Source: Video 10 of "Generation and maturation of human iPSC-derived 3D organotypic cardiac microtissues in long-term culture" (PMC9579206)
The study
The authors differentiate human iPSCs towards heart lineages in a flat layer, dissociate them on day 15, let them aggregate without a scaffold in low-attachment wells, and keep the aggregates in long-term culture. They study cell composition, structure, metabolism and drug responses.

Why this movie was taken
By its number it belongs to the doxorubicin series (Videos 9-14). Microtissues older than 50 days were kept untreated or given 0.1 or 1 µg/mL doxorubicin, a chemotherapy drug, for 6 days and filmed daily. The dose and day of this file are not given in the available text; it may be an untreated control, but this is unsure. It is a single panel of one microtissue in transmitted light on a confocal microscope at 37 °C, with no fluorescent marker; dark areas are where less light passes. The methods give such recordings as equivalent to 60 frames per second for 15 s. No clock is printed. Scale bar 200 µm.

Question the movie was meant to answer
Does the microtissue contract, how often and how regularly, and what are its shape and edges like?

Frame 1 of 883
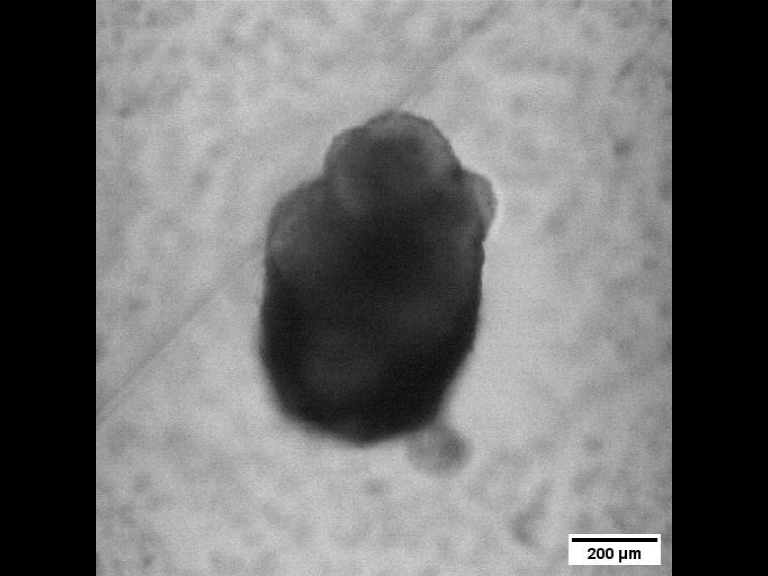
This heart microtissue is a scaffold-free aggregate in which iPSC-derived cells hold one another together through their own adhesions and, probably, secreted matrix. In such cultures cardiomyocytes supply the force, usually alongside fibroblast-like and other non-muscle cells. Pacemaker-like cells depolarise spontaneously, gap junctions pass the action potential on, and calcium entry triggers further release from the sarcoplasmic reticulum, so that sarcomeres shorten together; calcium reuptake then relaxes them. The recording tests whether that chain still works, and how regularly. Doxorubicin can damage it through topoisomerase IIβ, mitochondria and calcium handling, but whether this tissue received the drug is unknown.

At this moment the microtissue is a cohesive body roughly 0.8 mm long and 0.5 mm wide. Its main mass blocks nearly all light, as thick, densely packed tissue would, although dead or pigmented material could add to this. Paler lobes at one end are thinner or looser, perhaps rich in non-muscle cells or fluid-filled, and a small, pale bud touches the opposite end. The outline is mostly smooth, with no broad shedding of cells, so the tissue is structurally intact at its edge. The opaque core could still hide dead cells at this size, and a single frame cannot show whether it is beating.

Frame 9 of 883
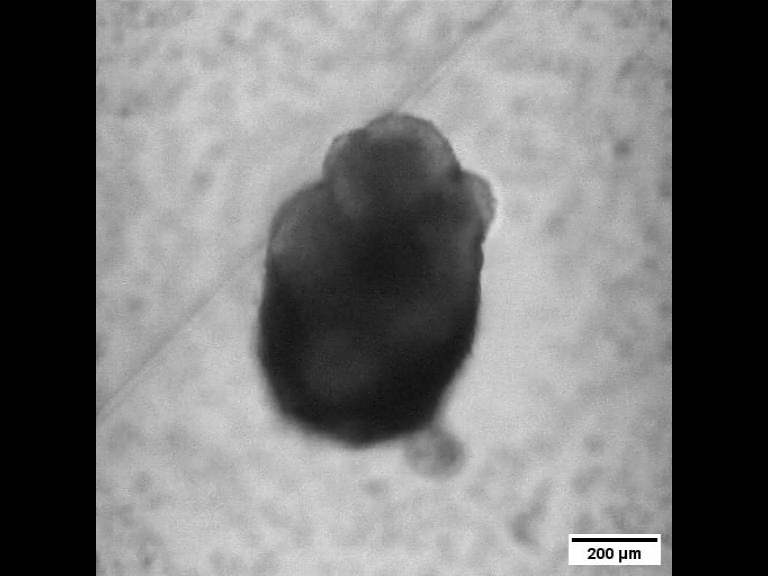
The cardiomyocytes are probably carrying the microtissue through one phase of a beat. Over eight frames, about 0.13 s at the stated 60 frames per second, the tissue changes shape while the dish beneath it stays still, so stage movement is not the cause. The shoulder beside the pale lobes draws inward and the cleft between the lobes deepens, while the opposite end swings sideways by about 9 µm and outward by about 8 µm. The shift keeps one direction but is fast at first and then slows, most of it being over within four frames. That fits many coupled cells changing tension together and is too fast for growth or cell migration.

Shortening muscle at the lobed end could displace the nearly incompressible tissue toward the other end, but relaxation, which typically slows toward its end, or a slight roll of the whole body could look similar. Only the return stroke will tell. The pale bud travels with the adjoining main mass, so it is probably attached and carried passively. One movement says nothing yet about rate or regularity.

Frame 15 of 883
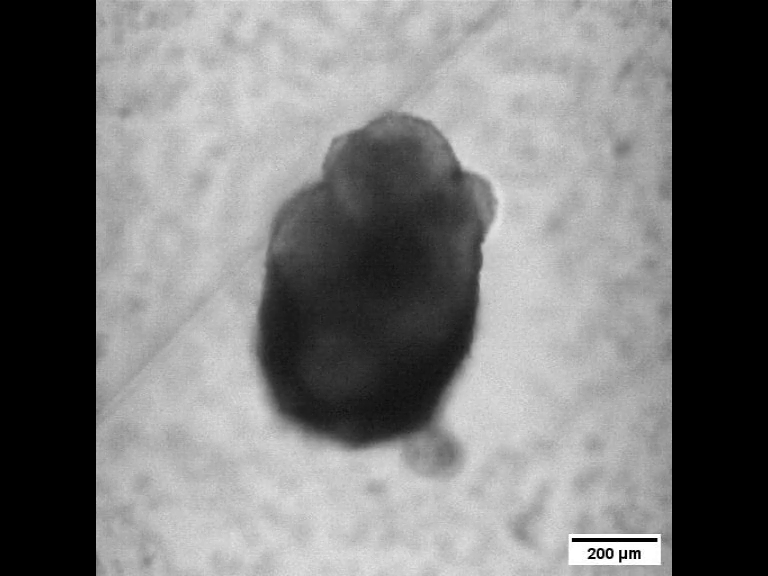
The microtissue has almost stopped changing shape, so its cardiomyocytes are probably near a turning point of the beat or settling into rest. Over these six frames, about 0.1 s at the stated rate, the flank above the pale bud and the bud itself shift sideways by only 3-4 µm and the shoulder draws in by about 2 µm, while the lobes and the cleft hold nearly the same form. This is smaller and slower than the movement just before, continues in its direction, and the shoulder has not sprung back.

If the earlier movement was contraction, the muscle may now be holding tension while calcium remains bound to troponin and cross-bridges keep cycling. If it was relaxation, calcium has probably been largely cleared and elastic recoil is nearly complete. Transmitted light cannot separate these two, and a small residual roll of the whole body also remains possible. Without a return stroke, a complete beat is still unproven and no rate can be given.

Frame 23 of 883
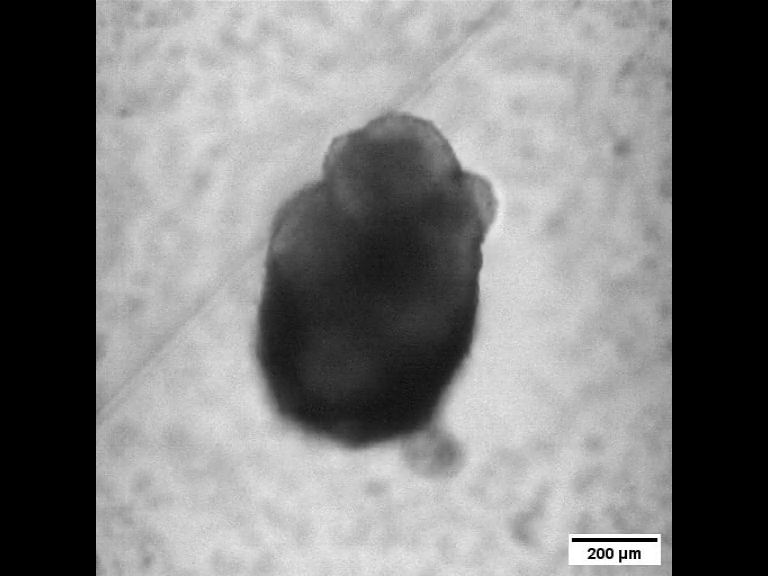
The microtissue holds still over these eight frames, about 0.13 s at the stated rate. Its flanks, shoulder, lobes and attached bud keep their positions to within a few micrometres, so the slow drift seen just before has now died away and no return stroke has begun.

A pause of this length tilts the reading modestly toward rest. A twitch usually passes through its peak briefly, because calcium is already being pumped back into the sarcoplasmic reticulum as force tops out, whereas relaxed cardiomyocytes hold their length until the next spontaneous depolarisation. The earlier movement may therefore have been the end of relaxation, with the cells now in diastole. Contractions in iPSC-derived tissue can be slow, however, so a sustained contraction is not excluded. The stillness is too short to suggest arrest or drug damage, and the beat interval remains unknown.

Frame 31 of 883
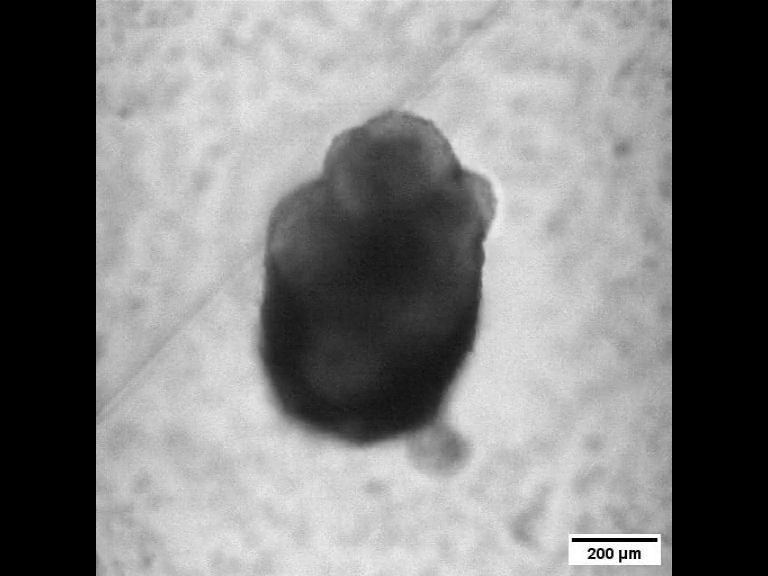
The microtissue now makes the return stroke, and its cardiomyocytes are probably contracting out of the rest just described. The end with the bud moves back sideways by about 14 µm and inward by about 10 µm, the shoulder bulges outward and the cleft between the lobes becomes shallower. Each change reverses the first movement, which makes slow drift unlikely.

Timing supports contraction. After the pause, most displacement at the budded end takes only about 0.05 s at the stated rate, peaks, and has barely begun to turn back by the end of the interval, whereas the earlier movement only slowed and tapered off. A fast start fits a near-synchronous action potential and calcium release, while relaxation usually tails off as calcium is pumped back. Muscle in the dense main mass may be pulling that end inward and pushing nearly incompressible tissue into a softer shoulder. The lobed tip shifts outward by about 4 µm at the same time, so part of the inward movement is the whole body tilting or sliding rather than shortening. The first movement was therefore more likely relaxation than shortening at the lobed end. The beat interval needs the next matching stroke.

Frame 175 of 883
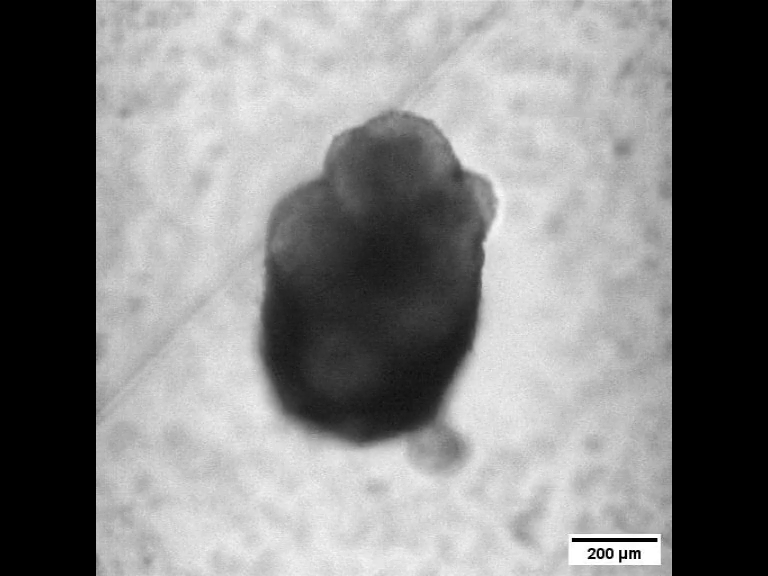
The microtissue keeps beating with the same mechanical pattern, so its cardiomyocytes still fire repeatedly and pull together. In each cycle the budded end makes a fast stroke of about 14 µm sideways and 10 µm inward, mostly within 0.07 s, drifts back over roughly 0.2 s and then rests for about as long. This fast-slow-pause sequence matches the first strokes and strengthens the reading of contraction, relaxation and diastole, although transmitted light still cannot show calcium.

Five full strokes follow the first one in this interval, 29-30 frames apart, with none missed and no full-sized beat added. At the stated 60 frames per second that is about 0.49 s, or near 120 beats per minute. This spontaneous pacemaker rate is brisk for iPSC-derived heart tissue: in another study pacemaker-type clusters settled at 70-90 beats per minute and ventricular-type ones near 40 [PMC5644063].

Outline, lobes and attached bud are unchanged, with no visible shedding. Robust beating does not reveal whether doxorubicin was given, since rate alone cannot separate treated from untreated tissue.

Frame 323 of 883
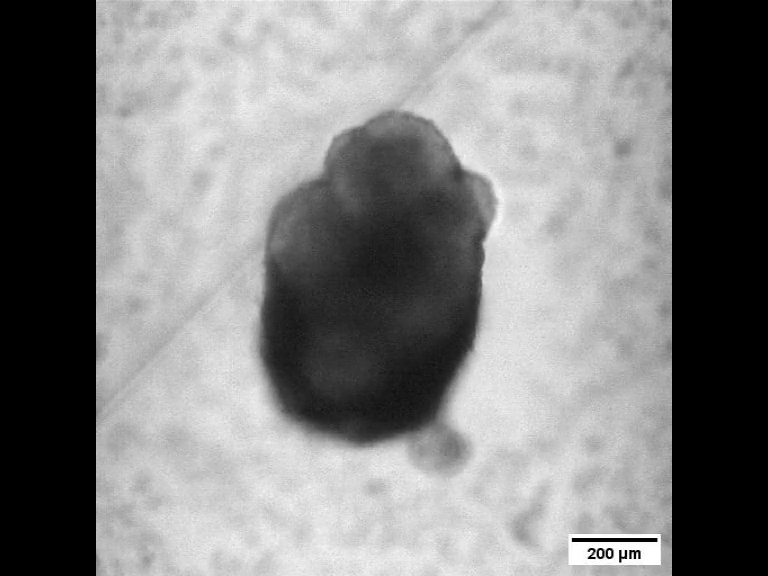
The microtissue keeps up the same coordinated beat, so its pacemaker cells are probably firing at a nearly unchanged rate while gap junctions keep spreading each action potential. Five more strokes occur since the previous note, each 29-30 frames after the last (about 0.49 s, near 120 beats per minute). None is missed and no full-sized beat intrudes, so the rhythm is regular over this stretch to within about a frame.

The budded end turns back soon after its fast stroke, drifts away over about 0.2 s, then lingers at the other extreme for another 0.2 s. A brief peak followed by a longer pause strengthens the reading of contraction and diastole. The stroke still spans about 14 µm sideways and 10 µm inward, as before, so there is no sign of fatigue; calcium cycling and ATP supply are presumably keeping pace.

The smooth edge, lobes and attached bud persist without visible shedding. Any doxorubicin effect remains undetermined, because a healthy-looking rhythm fits several conditions.

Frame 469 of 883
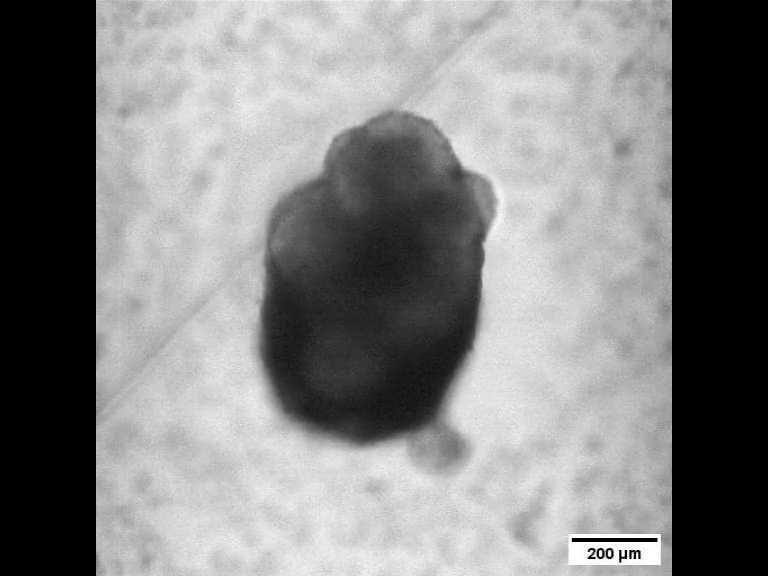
The microtissue's cardiomyocytes still contract as one coupled unit, with no visible change in beat pattern about 8 s into the recording. Five more strokes occur since the last note, 29-30 frames apart, so the rate remains near 120 beats per minute with no missed or extra full-sized beat. In each cycle the budded end drifts away over roughly 0.2-0.25 s, lingers for almost 0.2 s, then returns by about 14 µm sideways and 10 µm inward, mostly in under 0.1 s.

The dense, budded half moves largely in one direction while the lobed tip shifts only about 4 µm. Contractile muscle may be concentrated in the dense half, or the lobed end may act as a pivot by resting against the dish; displacement alone does not map force. The shoulder between them spreads outward at each stroke, so the tissue changes shape and does not merely swing.

The edge stays intact and the bud attached. Spontaneous pacing, conduction and relaxation therefore appear stable over seconds, but slower drug injury could still be missed.

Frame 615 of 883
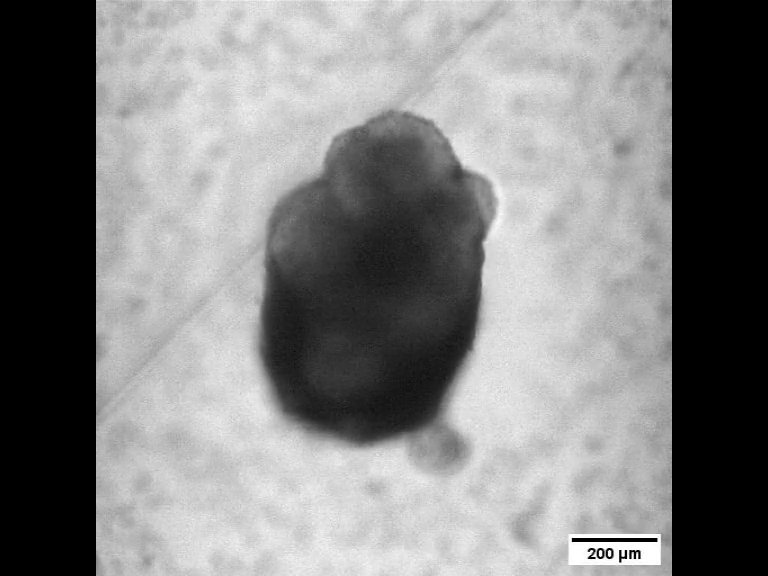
The microtissue's cardiomyocytes still shorten and relax as one coupled unit, with no visible change in the beat about 10 s into the recording. After its fast stroke the budded end drifts away for roughly 0.25 s, stays near that extreme for nearly 0.2 s, then makes most of its return of about 17 µm (14 sideways, 10 inward) within about 0.07 s. Five more strokes occur since the last note, again 29-30 frames apart, so the rate remains near 120 per minute with no missed or extra full-sized beat.

At matching points of the cycle the flanks, lobes and bud lie within a micrometre or so of where they were. The tissue therefore regains its length after each beat, without progressive shortening or loss of stroke. Calcium removal and cross-bridge detachment probably keep pace even at this brisk rate, arguing against a developing contracture. The edge remains intact; drug exposure remains unknown.

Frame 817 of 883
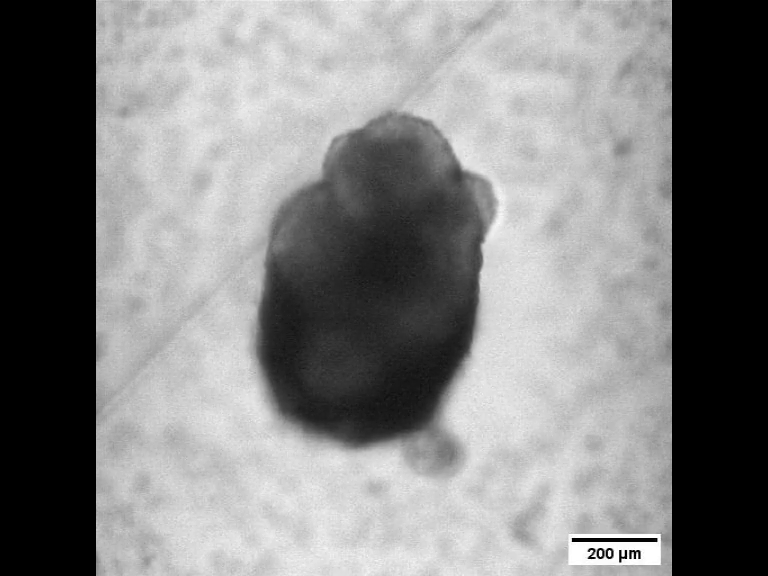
The cardiomyocytes have completed another rest and the next contraction is just starting, nearly 14 s into the recording. The budded end's offset of about 15 µm from the previous frame is a difference of phase: that frame lay near peak contraction, whereas the tissue is now close to its resting form, with the shoulder drawn in and the cleft deeper. In the last two frames the bud, flank, shoulder and cleft have all moved about 1-2 µm in the stroke direction, so an action potential has probably just spread through the muscle.

Before that, the budded end made its fast stroke within about 0.07 s, turned back after a brief peak, drifted away over roughly 0.2-0.25 s, then stayed almost still. Relaxation thus still finishes before the next beat, so calcium removal is presumably keeping up. Six complete strokes fall in this interval and the seventh is beginning, all 29-30 frames apart, so pacing stays steady near 120 per minute.

The edge remains intact. In other human iPSC-cardiomyocyte cultures repeated doxorubicin causes arrhythmic beating and smaller beats [PMC5065579], and anthracyclines can also raise the rate [PMC7956936]. Neither irregularity nor shrinking strokes is evident here, but exposure cannot be excluded.

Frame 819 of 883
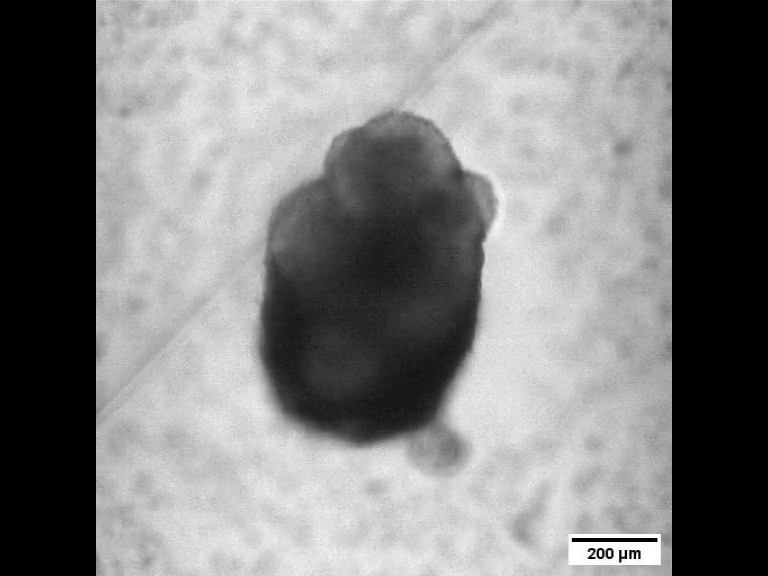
The cardiomyocytes are contracting, carrying on the stroke that had just begun. Within two frames, about 0.03 s at the stated rate, the budded end swings sideways by about 10 µm and inward by about 8 µm while the shoulder near the lobes bulges outward by about 7 µm and the cleft becomes shallower. The lobed tip shifts only about 3 µm, outward along the same axis, and the dish stays still.

This interval catches the steep part of the stroke, about two-thirds of the whole swing. An action potential probably spread through gap junctions quickly enough for most of the dense muscle to release calcium almost together; poorly coupled cells would more likely produce a slow or patchy movement. Because both ends shift the same way along the tissue, true end-to-end shortening is under 1% of its length, so much of the swing may be bending or rolling caused by unevenly placed muscle, and displacement is not a measure of force.

The bud moves with the tissue and remains attached. The abrupt onset strengthens the reading of this stroke as contraction, but says nothing new about drug exposure.

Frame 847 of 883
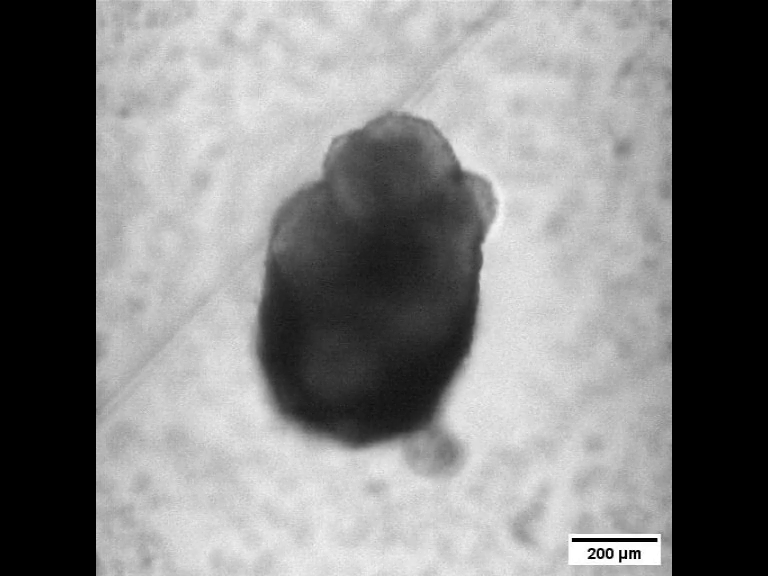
The cardiomyocytes have relaxed from the contraction just described, rested, and are only now starting the next one. The budded end turns back within about 0.1 s of its stroke and drifts outward and sideways by nearly 20 µm in all, most of it done within about 0.2 s of the stroke. The tissue then holds almost still for about 0.2 s, with the shoulder drawn in once more, before a first shift of about 3 µm in the stroke direction appears across bud, shoulder and cleft.

During the drift, calcium is presumably being pumped back into the sarcoplasmic reticulum and carried out of the cells while stretched tissue recoils. The flat pause suggests relaxation was complete, leaving pacemaker-like cells to depolarise to threshold.

No second stroke interrupts the recovery, so a full-sized extra beat within this cycle is unlikely. The new onset comes 30 frames after the matching onset of the previous beat, about 0.5 s, in line with the established rate. Edges and bud remain intact.

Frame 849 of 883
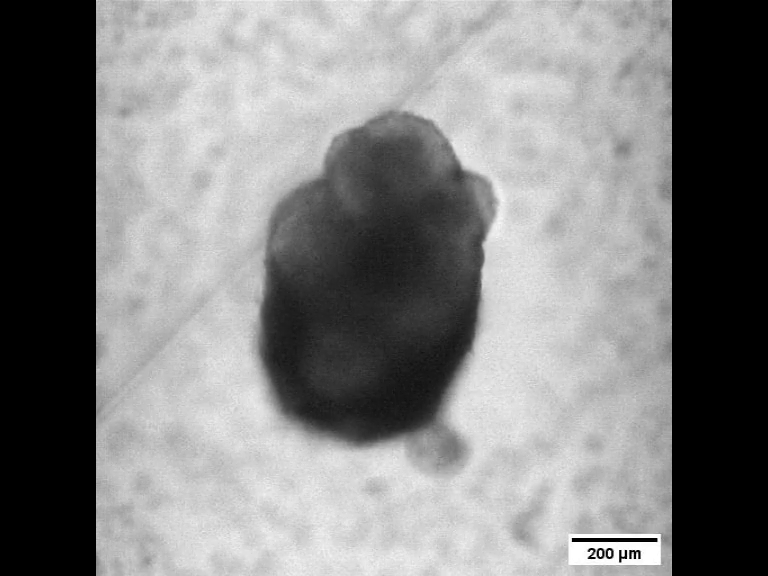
The cardiomyocytes are contracting again, continuing the onset that ended the last interval. Within two frames, about 0.03 s at the stated rate, the budded end swings sideways by about 10 µm and inward by about 7 µm and the shoulder bulges by about 7 µm, while the lobed tip shifts only about 3 µm outward and the dish does not move. About two-thirds of the whole swing falls in this short step, as expected if a rapidly spreading action potential triggers calcium release through most of the dense muscle almost together.

This stroke comes 30 frames after the one caught at the same steep phase, with only a full relaxation and pause between them. It therefore gives a direct beat-to-beat interval of about 0.5 s, or 120 per minute, to within about a frame. The similar size and direction suggest that the sarcoplasmic reticulum refilled enough to support another full twitch. Drug exposure remains unknown.

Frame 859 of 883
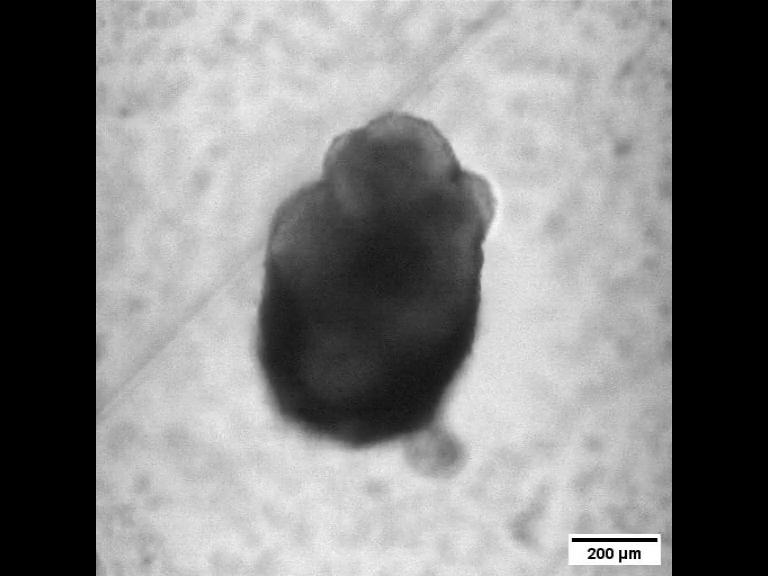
The cardiomyocytes have passed the peak of the contraction just caught and are now relaxing. The budded end moves only slightly further in the stroke direction over two frames, then reverses and drifts back sideways by about 10 µm and outward by about 8 µm over the next eight frames (about 0.13 s at the stated rate). The shoulder draws most of the way in again, while the lobed tip moves less.

The early turn, roughly 0.07-0.1 s after the tissue was last at rest, suggests a brief active state: calcium is probably already being pumped into the sarcoplasmic reticulum and extruded by sodium-calcium exchange, so cross-bridges detach and stretched tissue recoils. The slower return fits that gradual process. Compared with the resting form before this beat, relaxation is about 70% complete. In other work, engineered human iPSC heart tissue paced at 3 Hz took about 0.11 s to peak force, and an atrial-like version about 0.08 s [PMC6294072], so this rise is fast but not implausible. The displacement peak, shaped partly by rolling, may still not coincide with peak tension.

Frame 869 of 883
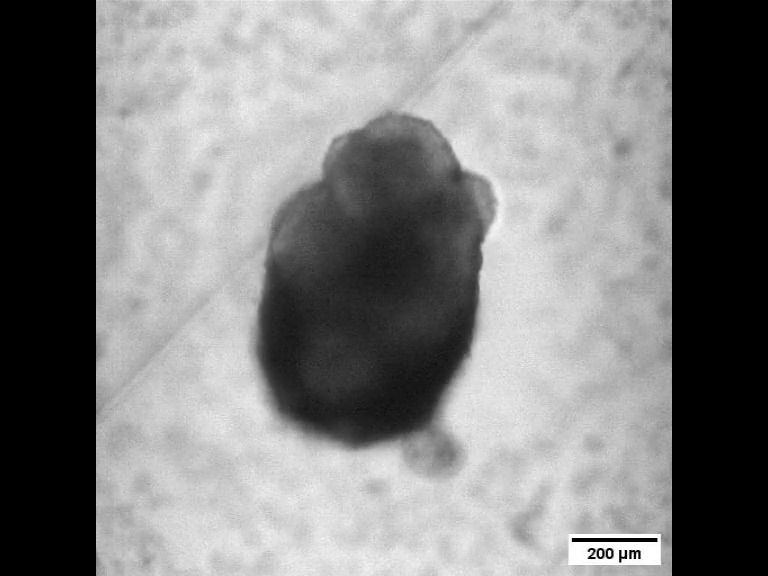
The cardiomyocytes finish relaxing from the beat just described and reach diastole. The budded end drifts a further 5-10 µm sideways, with only a slight outward shift, and the flank above the bud draws in. Most of this takes about 0.1 s at the stated rate, after which the tissue is almost still, while the lobes hardly move. This confirms that relaxation was incomplete at the previous note.

The slowing tail fits falling calcium, fewer attached cross-bridges and elastic recoil that weakens as the tissue nears its resting shape, although viscous drag and a slight roll could also damp the motion. The return is nearly complete about 20 frames (0.33 s) after the steep stroke, leaving roughly 10 frames of rest if the established interval holds.

No early stroke interrupts this recovery, so a full-sized premature beat is unlikely here. Pacemaker-like cells are presumably drifting toward threshold. The edge and attached bud remain intact.

